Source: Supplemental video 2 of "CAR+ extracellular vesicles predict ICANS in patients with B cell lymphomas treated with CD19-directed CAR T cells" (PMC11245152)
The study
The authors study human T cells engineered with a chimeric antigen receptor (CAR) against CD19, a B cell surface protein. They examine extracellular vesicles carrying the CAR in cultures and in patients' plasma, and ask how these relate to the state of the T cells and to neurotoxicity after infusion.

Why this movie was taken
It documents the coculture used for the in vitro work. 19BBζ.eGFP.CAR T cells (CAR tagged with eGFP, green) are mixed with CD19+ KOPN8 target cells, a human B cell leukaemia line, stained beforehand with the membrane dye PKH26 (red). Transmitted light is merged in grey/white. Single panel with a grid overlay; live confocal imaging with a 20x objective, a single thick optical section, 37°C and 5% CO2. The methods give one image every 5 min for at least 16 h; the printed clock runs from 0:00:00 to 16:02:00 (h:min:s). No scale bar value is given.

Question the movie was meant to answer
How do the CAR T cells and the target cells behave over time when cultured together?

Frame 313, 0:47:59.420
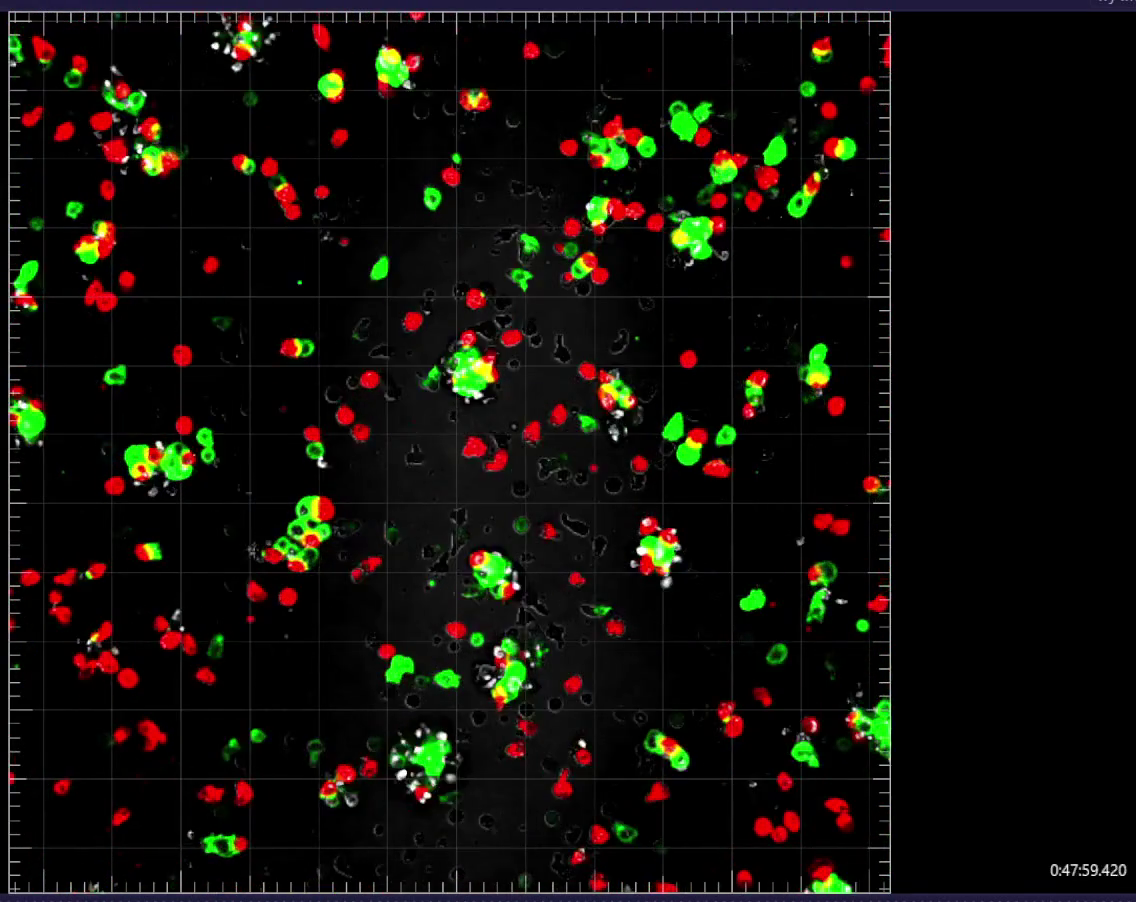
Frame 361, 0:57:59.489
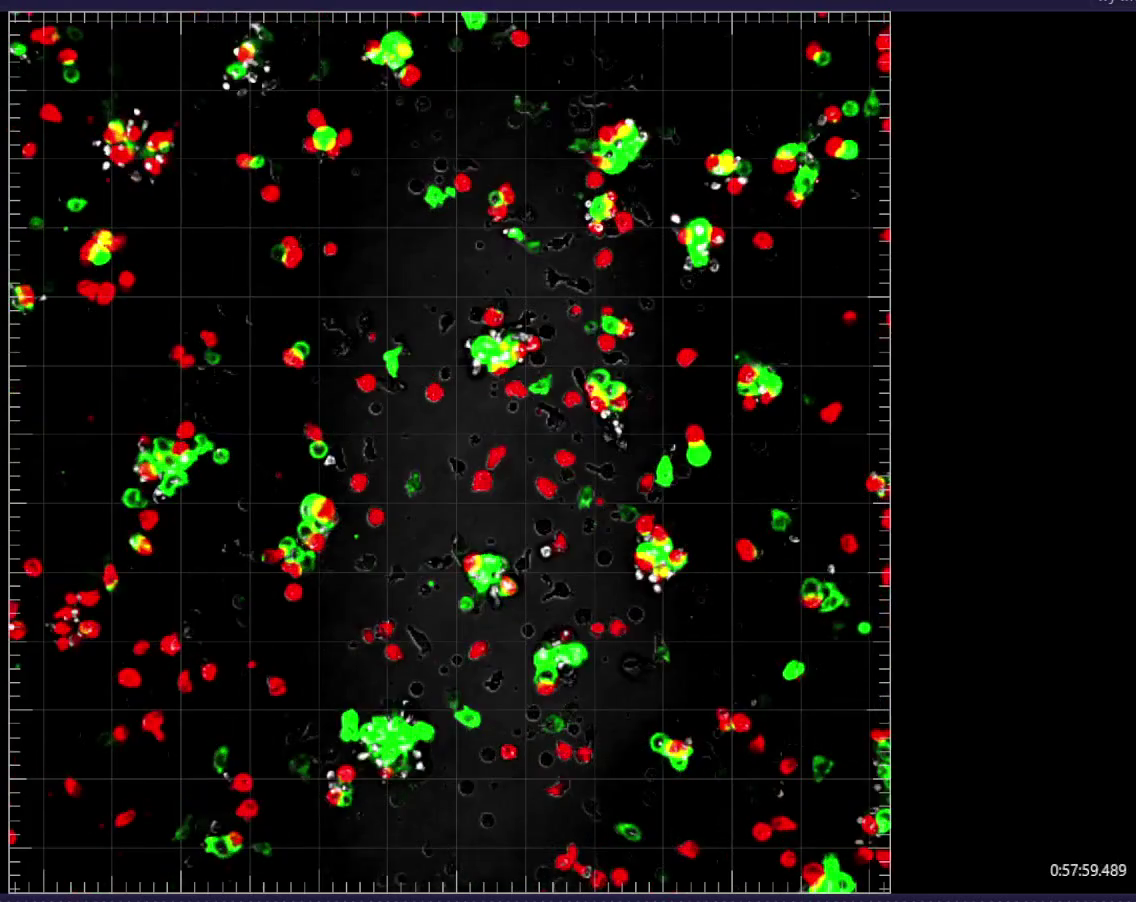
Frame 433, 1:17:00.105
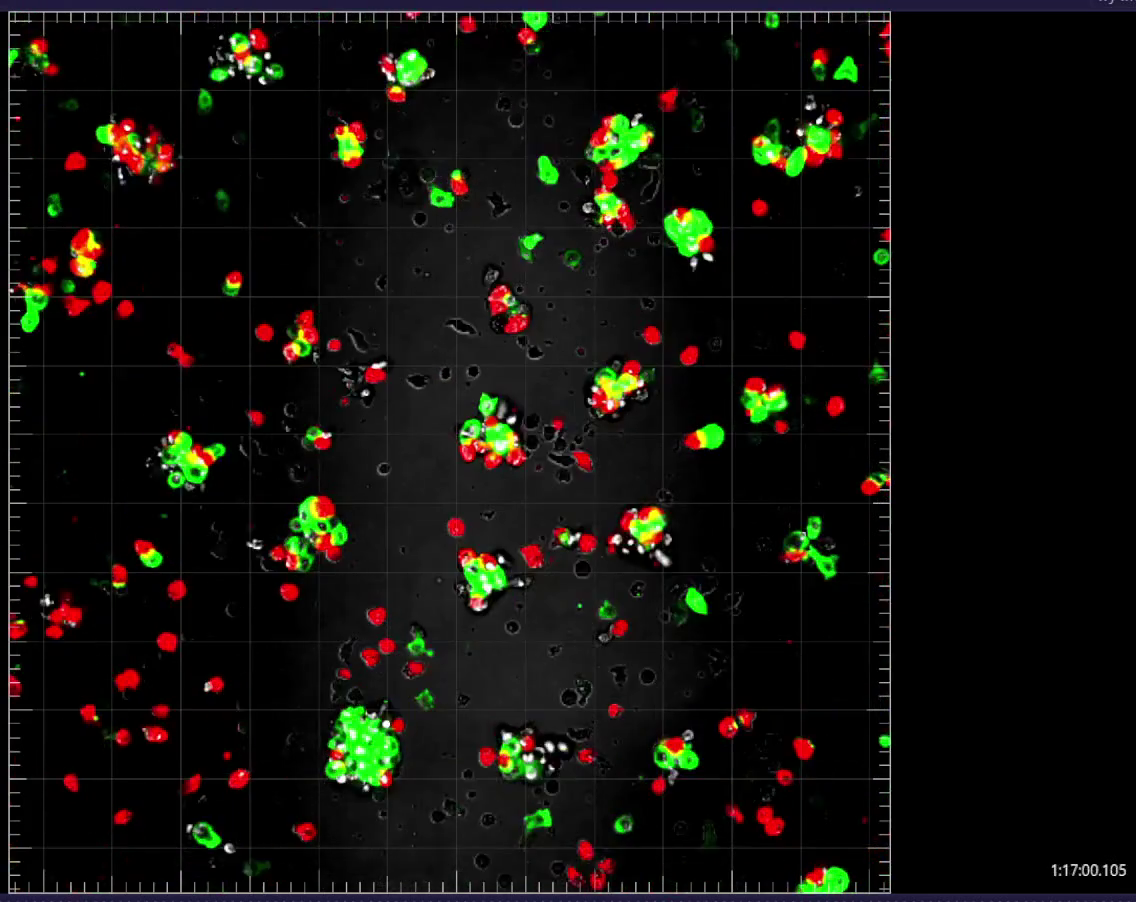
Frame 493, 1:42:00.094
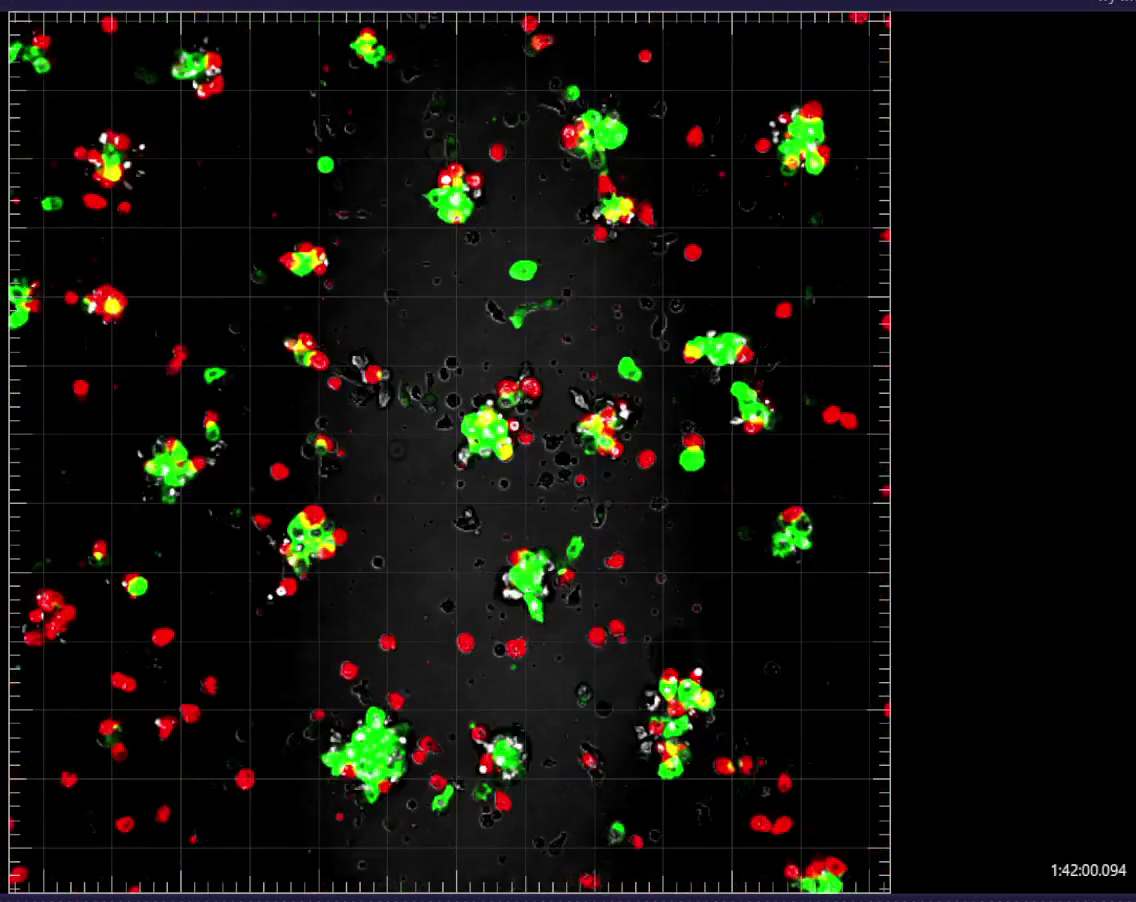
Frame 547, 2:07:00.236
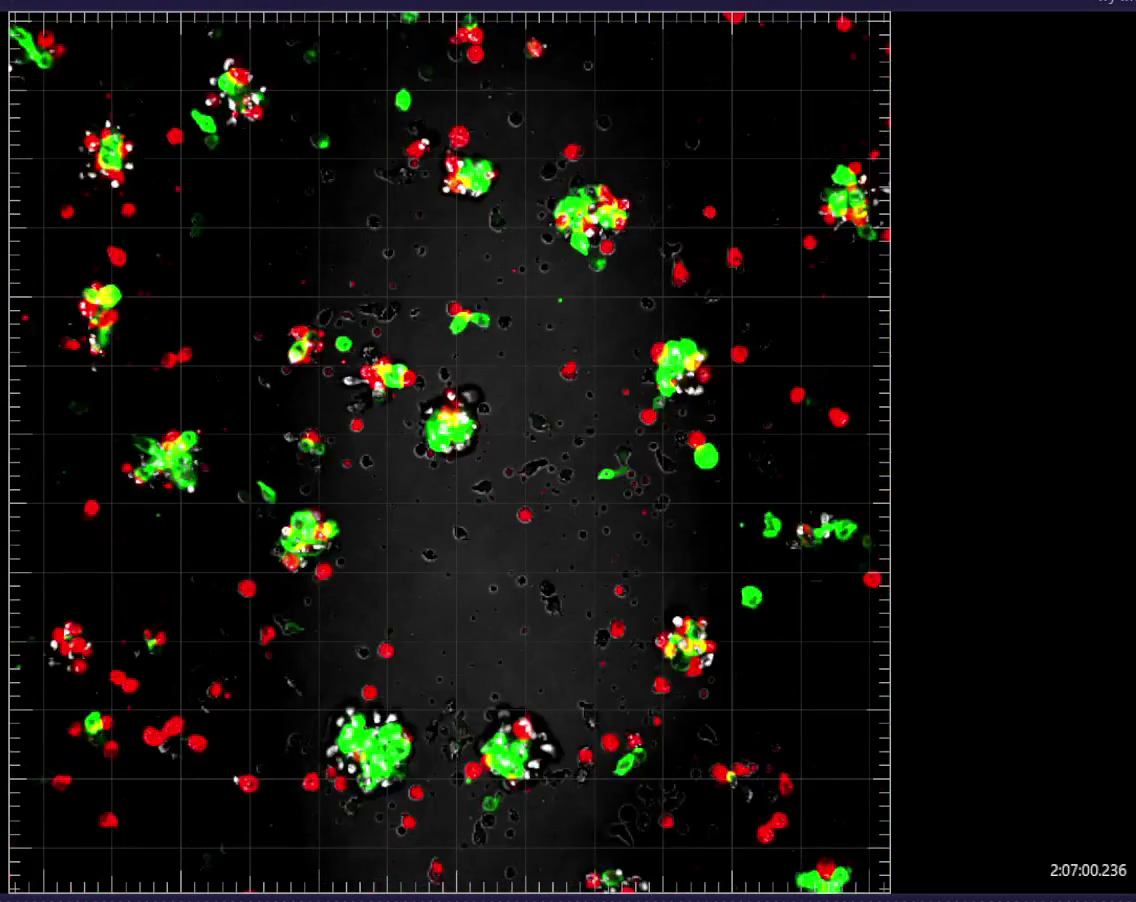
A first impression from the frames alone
The spot of the long-held target still carries a compact labelled body after a rosette engulfs and leaves it, until the end of the movie. Seen: a rosette covers the pair between about 4:52 and 5:27. When it has moved off by 5:37, a compact PKH26-labelled body lies at nearly the same position as the former pair's target, to within about a cell diameter. A labelled body remains there in the sampled frames until 16:02, with only slight shifts. Inference: this may be the same leukaemia cell, which would have passed through single-cell contact and a multi-T-cell rosette and then been left behind. It could be a resistant or CD19-depleted survivor, or a dead cell stuck to the dish that T cells no longer engage. Identity is hidden while the rosette covers it, and cells also pass close by around 7:00. The notes discuss fixed late bodies but do not link this one to the capped pair.

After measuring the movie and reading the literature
Held leukaemia cell stays after cluster leaves
One leukaemia cell (1 of 1 followed in full), held by a single CAR T cell for about five hours, develops a pale rim while still held, remains in place when the T cell is gone together with a passing cluster, and a red body then stays at that spot until the film ends; it is probably a dead cell and not a survivor, but no death stain was used.

The first reader asked whether the red body left behind by a rosette is the long-held leukaemia cell, perhaps a resistant survivor. For this one cell (1 of 1 followed), identity through the rosette is almost sure; the survivor reading is the weaker one, but death is untested, because the movie has no death dye and no CD19 stain.

What is seen. The cell moves and changes shape, then one bright CAR T cell attaches at 0:34 and stays in contact to 5:27, about 4 h 53 min. From about 3:30 to 4:00 a pale red rim appears around a bright off-centre core: dim pixels rise from about 80 to 197 and then 281, before the rosette arrives at 4:27-4:32. The rosette does not hide the target; it is visible, partly overlapped, in 13 of 13 images. At 5:32 rosette and T cell are gone and the target remains with the same rim (dim fraction 0.53 during, 0.56 after), a look shared by only 1-7% of free red cells. At 7:42-7:47 the rim vanishes; integrated red is similar and the dark particle beside it stays. A body occupies the spot in 98% of images to 16:02, and green comes near in 1 of 129.

What goes against it. The rimmed area (452 px) is about the cell's own area before contact (436), so swelling is not shown. At 7:42-8:32 the body shifts by 5-6 px, brightens and changes look, so late replacement is the weakest link. It becomes really still only after about 9 h. The rim is not validated as a sign of death. Published CAR T data link longer contacts largely to non-killing T cells.

Inference. Loss of shape change, no growth or division for ten hours and no re-engagement fit a cell that died while held and stuck to the dish, about 80%. The paper's Supplemental Figure 1A shows SYTOX-positive, PKH26-labelled KOPN8 free of clusters at 1, 4 and 6 h, the ordinary background for such bodies; in the passages read, single cells are not followed.

The nearest work opened reports apoptosis and secondary necrosis of NALM6 after CTL contact. What is left is one long contact that ends as a rosette passes. A second held case was not found, and cause is untested.

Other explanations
1. A drifting cell replaced the target under the rosette. Against: visible in 13 of 13 images, same rim, same place. ~3%.
2. Replacement later, at 7:02-7:57. For: cells pass close, the rim vanishes, brightness rises and the centroid moves about 6 px. Against: passing red cells are seen separately before and after (frames 1256-1341), integrated red is similar, the dark particle stays. ~8%.
3. Living resistant or CD19-depleted cell. For: compact bright body for 10 h; the rimmed area equals its free area, so no swelling is proved; the paper reports CD19 on CAR+ vesicles and mentions trogocytosis. Against: loss of movement and shape change, no growth or division, no re-engagement. CD19 not measured. ~15%.
4. The rim is optical (out-of-focus part, display, or a second unresolved fragment). For: half-red cells within a ring are seen among passing cells. Against: gradual onset; two distant fixed bodies, (653,793) and (681,593), do not change when this rim vanishes (by eye). ~20% for the rim; persistence is not affected.
5. The rosette killed the cell. Against: the rim starts 30-60 min before it arrives, but the rim is not proof of death. ~10%.

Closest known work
Nearest: PMC9043813 (opened, passages): human CTL against NALM6 B-leukaemia cells with a caspase FRET sensor; apoptosis followed by secondary necrosis with increased cell volume. Same: delayed change of a leukaemia target after CTL contact. Differs: real death reporter, SEA-driven killing, no rosette; a volume increase beyond normal size is not shown in our cell.
PMC10837176 (opened, passages): 19-41BB CAR T cells and NALM6 in nanowells; mean conjugation 94 min (115 min for PI9-expressing targets), the increase largely from non-killing contacts. Differs: about 293 min here, open culture. Its link of longer contacts to non-killers counts against the killed reading.
PMC8008054 (opened, passages): NK cells; time to kill and time to detach; some kills take almost 3 h; with Daudi targets about half detach.
PMC5059872 (opened, passages): CTLs must detach from dying targets for serial killing.
PMC5978443 (opened, passages): CAR synapses, general.
PMC8410835 (abstract listing only): binary killing of B lymphoma cells.
Left as new: only the single sequence of one long contact ending as a rosette passes, target left behind. I found no such description in 9 searches of open papers.

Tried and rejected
A first tracker lost the target when red and green merged; replaced. Tracing red bodies of the last image: 9 of the other 10 long-fixed bodies settle at 5:27 or later; the tenth, (490,760), links back to frame 426 by proximity only and through a rosette, so it is not counted. Rim search: no second held target; hits were a multicellular clump near (580,752), a brief free cell and the fixed body at (307,336). Video 1 too small. 'Swelling', used in my first draft, is dropped: the rimmed area does not exceed the free cell's area. Transmitted light was not used as a death test: the spot is at the edge of the bright field.

